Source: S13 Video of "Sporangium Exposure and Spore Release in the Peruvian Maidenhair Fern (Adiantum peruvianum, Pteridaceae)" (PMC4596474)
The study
The authors use time-lapse, microscopy and high-speed filming of greenhouse-grown plants to study the structures that carry the spores. False indusia are small kidney-shaped flaps at the margin of each pinnule (leaflet), on its underside. They turn from light green to dark brown as they mature. Their own undersides carry densely packed sporangia, the stalked capsules that contain the spores.

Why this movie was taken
It is one of the time-lapse recordings of mature false indusia during water loss. One mature false indusium (dark) is filmed on a piece of pinnule margin (green) cut from the plant. It is unstained, in natural colour and in a single view. One frame was taken every 5 min; 42 frames cover about 205 min. There is no printed clock or scale bar. In this species false indusia average 4.4 mm by 2.8 mm, sporangia are about 0.3 mm long and spores about 0.05 mm across. Temperature and humidity are not stated for this recording.

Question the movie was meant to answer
What happens to a mature false indusium, and to the sporangia and spores it carries, as it dries, and when?

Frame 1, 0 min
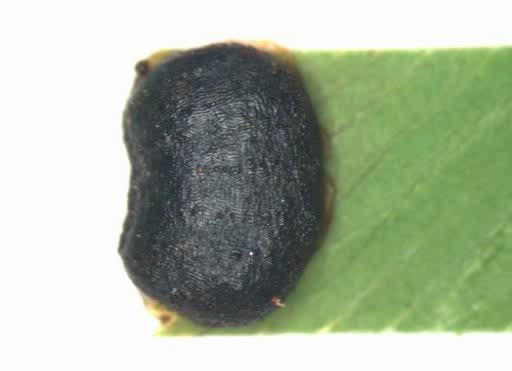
The false indusium is a reflexed flap of pinnule margin, folded onto the leaflet's underside as a lid over the sporangia on its hidden inner face. The fold, probably along the notched outer side, should act as the hinge, with the convex inner side as the free edge.

In ferns of this kind, each sporangium carries an annulus, a row of unevenly thickened epidermal cells that serves dehiscence (PMC9100820). As these cells lose water, tension bends the annulus back and tears the capsule open; cavitation then releases the tension, and the annulus snaps forward, throwing the spores. Excision has cut this piece off from its water supply, so the movie tests whether drying also moves the lid, exposing the sporangia before they fire.

At the start the flap is mature, as its dark pigmentation shows, and closed. It is smoothly domed, and its free edge lies against green lamina that looks flat and unwilted. Its epidermis forms fine wavy rows without deep wrinkles or collapse, suggesting that the tissue is still well hydrated. One compact brown body, about the size of a sporangium, sits exposed at the outer corner, and a few unresolved brown bits lie along the free edge. No open sporangia or clearly scattered spores are visible, so any dispersal should still lie ahead.

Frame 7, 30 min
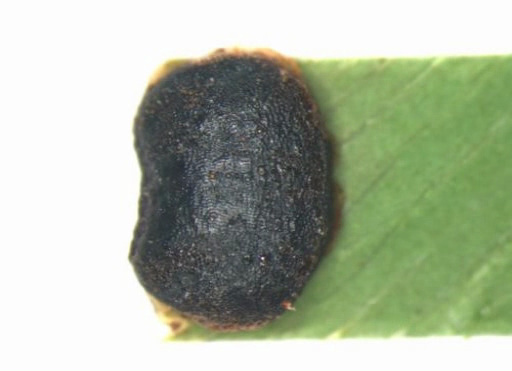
The false indusium is losing water but still holds its lid shut, so its main crop of sporangia stays covered. Its free edge keeps its place against the lamina and its overall outline shrinks by only a few per cent. The epidermal relief gradually roughens and brown flecks appear between the rows. The flecks hold their positions from frame to frame, so they belong to the surface and probably mark epidermal cells losing volume, rather than spores landing on it. At the two ends the dark tissue draws back slightly from a tan rim at one and a granular brown band at the other, both probably drying flap margin.

One event is abrupt. The sporangium-sized body at the outer corner is compact until 10 min, elongated and two-lobed at 15 min, and gone by 20 min. It was probably an exposed sporangium that bent open as its annulus dried, then sprang off, though simple detachment is possible. If so, exposed sporangia can dry and fire before the lid opens.

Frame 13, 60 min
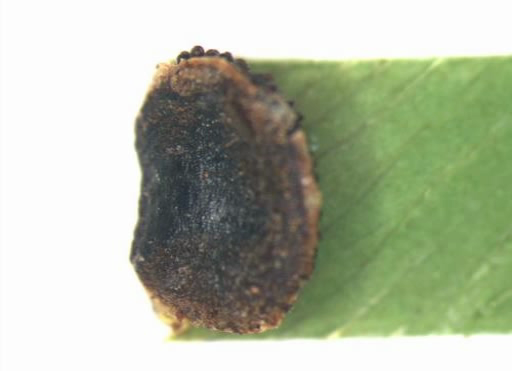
The false indusium is beginning to open: its free edge lifts off the lamina while the notched side stays put, supporting that side as the hinge. For the first 10 min it barely changes. From about 45 min the half nearest the free edge turns dull and mottled, probably as its surface cells empty and wrinkle. At 45–50 min the free edge first spreads slightly outward, by about 0.1–0.15 mm taking the species' average flap length as the scale, as though the dome were flattening. By 55 min the tan margin is buckling, and between 55 and 60 min it rises out of focus and draws back over the flap, its shadow widening on the lamina. The exposed epidermis probably shrinks more than the inner face, bending the flap outward, with the thin margin drying first. The hinge half is still dark and glossy.

Opening leads at one end, where a crease forms and rounded dark sporangia emerge beneath the rim, the first just visible at 55 min. They look closed, and no discharge is evident, so exposure precedes firing for these.

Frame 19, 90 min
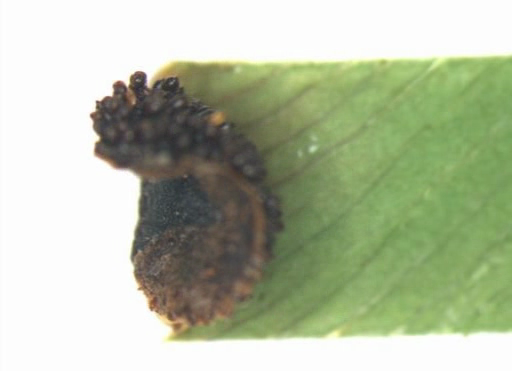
The false indusium is now turning inside out from the end that led, carrying its sporangia from under the lid into open air. The free edge there draws back in every frame, crosses the flap's outer face, passes the hinge line at about 75 min and projects roughly 0.6 mm beyond it by 90 min. The tip swings at about 0.15–0.2 mm per frame, on the species-average scale. The glossy hinge half stays in place, increasingly covered by the curl. This graded motion, without a jump, fits passive bending, with the outer face probably shrinking more than the inner. The opposite end lags: its edge frays and retracts, but it stays largely shut.

The single row of sporangia at 60 min becomes a dense, several-deep bank. As the inner face turns convex, capsules at its crest spread apart, especially by 85–90 min, which should give each annulus room to bend. Most still look round and closed, with no evident mass discharge or spore scatter. A tan body emerging at 75 min may be an emptied or aborted sporangium. Lamina veins beside the flap also look somewhat darker, perhaps because the leaf tissue is drying too.

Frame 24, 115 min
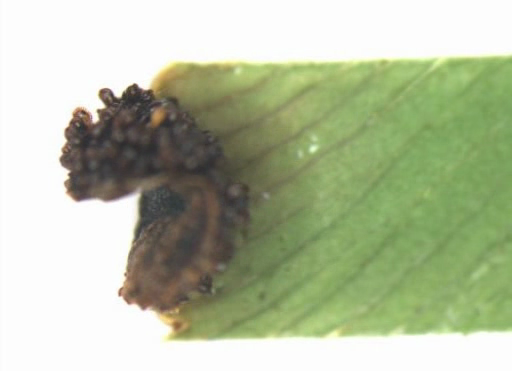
The false indusium keeps everting, and the bending now spreads into the end that lagged. The leading end swings farther beyond the hinge line but is already slowing, from about 0.13 to 0.08 mm per frame, so its bend is probably nearing the dry shape. Along the rest of the flap the free edge withdraws across the lamina. The lagging tip starts to move outward at about 105 min; by 110–115 min dark sporangia show beneath its rim, and that end has pulled back from the leaf corner. The visible glossy hinge tissue shrinks, mostly because the curl covers it. A drying front reaching this end later would explain the delay.

The exposed sporangia are drying too. On the outermost crest, one turns reddish-brown and by 105 min shows a comb-like arc, most likely its annulus, whose thick walls stand out as the thin ones sink inward. It may be starting to gape, but no snap is caught; at 5 min per frame, one could be missed. Most neighbours remain dark and rounded, and the tan body rides along still attached. A few small specks lie on the lamina, too few and ambiguous to count as spore discharge.

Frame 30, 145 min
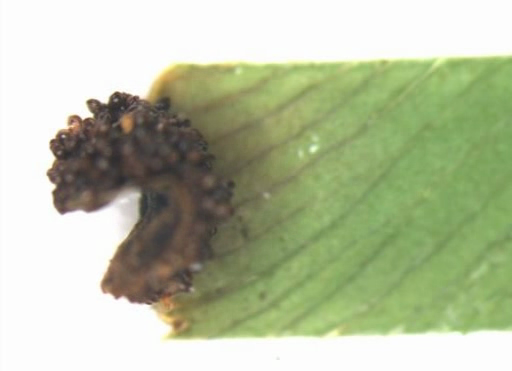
The false indusium is approaching the end of its bend. The leading end, curled past the hinge side, slows to about 0.02 mm per frame, while the lagging tip still swings outward from the leaf corner at about twice that rate. The glossy hinge tissue holds its place between them, so the flap bends into a C with its sporangia on the convex side. The free edge also creeps back across the lamina, ever more slowly and with no sudden jump, as expected if the flap is running out of water to lose.

Drying is reaching more of the capsules. On the leading crest, several sporangia become reddish, spread apart and show ridged or ring-like outlines, probably annuli with thin walls drawn inward. The one with the comb-like arc keeps its rounded form to 135 min, but by 140 min it is a hooked arch around a paler interior. It has probably gaped, perhaps with an unseen snap. By 140 min a reddish, angular fragment has also appeared beneath the lagging rim, probably part of an opened capsule. The bank remains full and the tan body stays attached, so mass firing has not begun. Dark specks uncovered beside the retreating edge could be spores or shed fragments.

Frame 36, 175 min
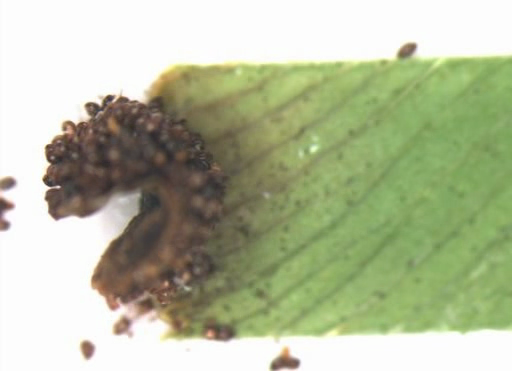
The sporangia have begun to fire, now that the flap's C-shape changes only slightly and most of the bank lies exposed. Discharge is abrupt: no capsule is loose at 150 min, but by 155 min sporangium-sized bodies lie beside the lagging end and beyond the leaf edge. Further bodies land at the lamina margins by 170 min. At the leading tip, a capsule that swells outward and reddens at 165–170 min is no longer projecting at 175 min, when bodies first lie beyond that end. Their size and scatter show whole sporangia coming away, some in clumps, which supports detachment in my 20 min reading; other ferns are also reported to eject sporangia (PMC12407044). Some bodies near the lagging end shift again after landing.

Spores are escaping too: spore-sized specks on the lamina rise from almost none at 155 min to about 20 by 165 min and 50 by 175 min, reaching the edge of view more than a flap-width away. Gravity would not carry them that far sideways, so recoil of annuli after cavitation probably throws both spores and capsules, although no snap is resolved. At the lagging end, a curled reddish strip is probably a torn-open capsule. Most sporangia remain attached, so firing is staggered, as expected if each reaches its own drying threshold.

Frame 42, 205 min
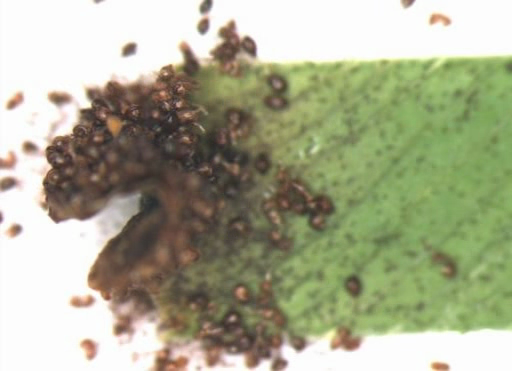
The sporangia have entered mass discharge while the flap barely moves, so the bending serves for exposure and the capsules themselves probably power dispersal. Firing spreads along the free edge: clumps land on the lamina between 180 and 185 min, and by 190 min many capsules are heaped around the end opposite the tan body. Capsules on the tan-body arm loosen and shift in every frame, turning outward on pale stalks, yet much of that bank remains at 205 min. Exposure alone therefore does not set firing order.

Fallen capsules include reddish, bent, probably emptied ones and dark, rounded ones. A rounded outline does not prove that spores remain inside, because in this species a fired annulus returns almost to its starting shape, as the study's high-speed films show. Some landed bodies vanish or move between frames, notably on the lamina between 195 and 205 min, so a few may snap after landing, though impacts could also shift them. Recoiling annuli probably also knock neighbours loose, explaining the clumps. Spores now dust the lamina thickly beside the free edge and more thinly as far as the view extends. Release is still incomplete, and 5-min sampling resolves no snap.

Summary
The false indusium works as a drying-driven lid, and its sporangia as separate drying-driven catapults. At 0 min the mature flap lies closed over its sporangia. It holds for about 45 min while its outer surface roughens, then flattens slightly. The free edge lifts by 55–60 min, beginning at one end, where closed sporangia emerge. The hinge side stays fixed as the flap everts, fastest at 75–95 min. The leading end passes the hinge line at about 75 min, and the other follows from about 105 min. Bending then slows, and by 145 min the flap is a C with its sporangia on the convex side, probably because the outer face shrinks more than the inner. The capsules dry in turn, some reddening and showing probable annuli from 105 min; at least one has probably gaped by 140 min. Discharge begins in earnest between 150 and 155 min, spores pepper the lamina by 175 min, and capsules come away in numbers from 180 min while the flap barely moves. Many remain attached at 205 min. Annulus recoil, known from other ferns, probably powers the throw.

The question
The movie answers the question partly. It shows the sequence clearly: the lid stays closed at first, lifts by 55–60 min (60 min frame), everts to expose the sporangia (115 and 145 min), and then spores and whole sporangia are released from about 155 min, heavily by 205 min. Opening therefore precedes the main discharge by about 95 min here, apart from one probable early loss at 15–20 min. That delay is not a rule: in the study's recording at 1-min intervals, spores already collect beside one flap within about 10 min, before its lid has visibly lifted. The mechanism remains inferred: no snap is resolved at 5-min intervals, water content is unmeasured, and no rewetting tests whether the bending is passive. The study's other recordings help: a mature flap under water stays shut until the water has gone, and a flap cut free of the leaf still bends. The movie ends before discharge finishes. With one excised flap at unstated humidity, these times may not hold on an intact plant.

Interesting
1. Whole sporangia leave this flap, some still rounded. They may act as dispersal units or fire after landing, but a fired annulus returns almost to its starting shape, so rounded capsules may be empty. I am confident that they detach, but unsure whether they hold spores. Detachment is not needed for release: on the study's other leaf pieces most capsules redden and stay attached while spores scatter. High-speed filming and spore counts of fallen capsules would test this.

2. Firing order does not follow exposure order: the first-exposed arm keeps much of its bank while the later-opening end sheds heavily. Crowding, maturity or local humidity could set each capsule's threshold. The pattern is clear here, but its cause is a guess, and a flap in another recording discharges first at the end that opens first. Tracking individual annuli under controlled humidity, with capsules thinned or left crowded, would separate these.

3. The flap opens from one end. A drying front, perhaps from a cut edge, or built-in asymmetry in the tissue could explain this. In the study's 1-min recording one flap also opens from one end, but its neighbour rises along its whole edge, so the asymmetry is not universal. Sealing either cut edge, filming many flaps, including attached ones, and sectioning both ends would distinguish the explanations; dry–wet cycles would test whether the bending is passive.

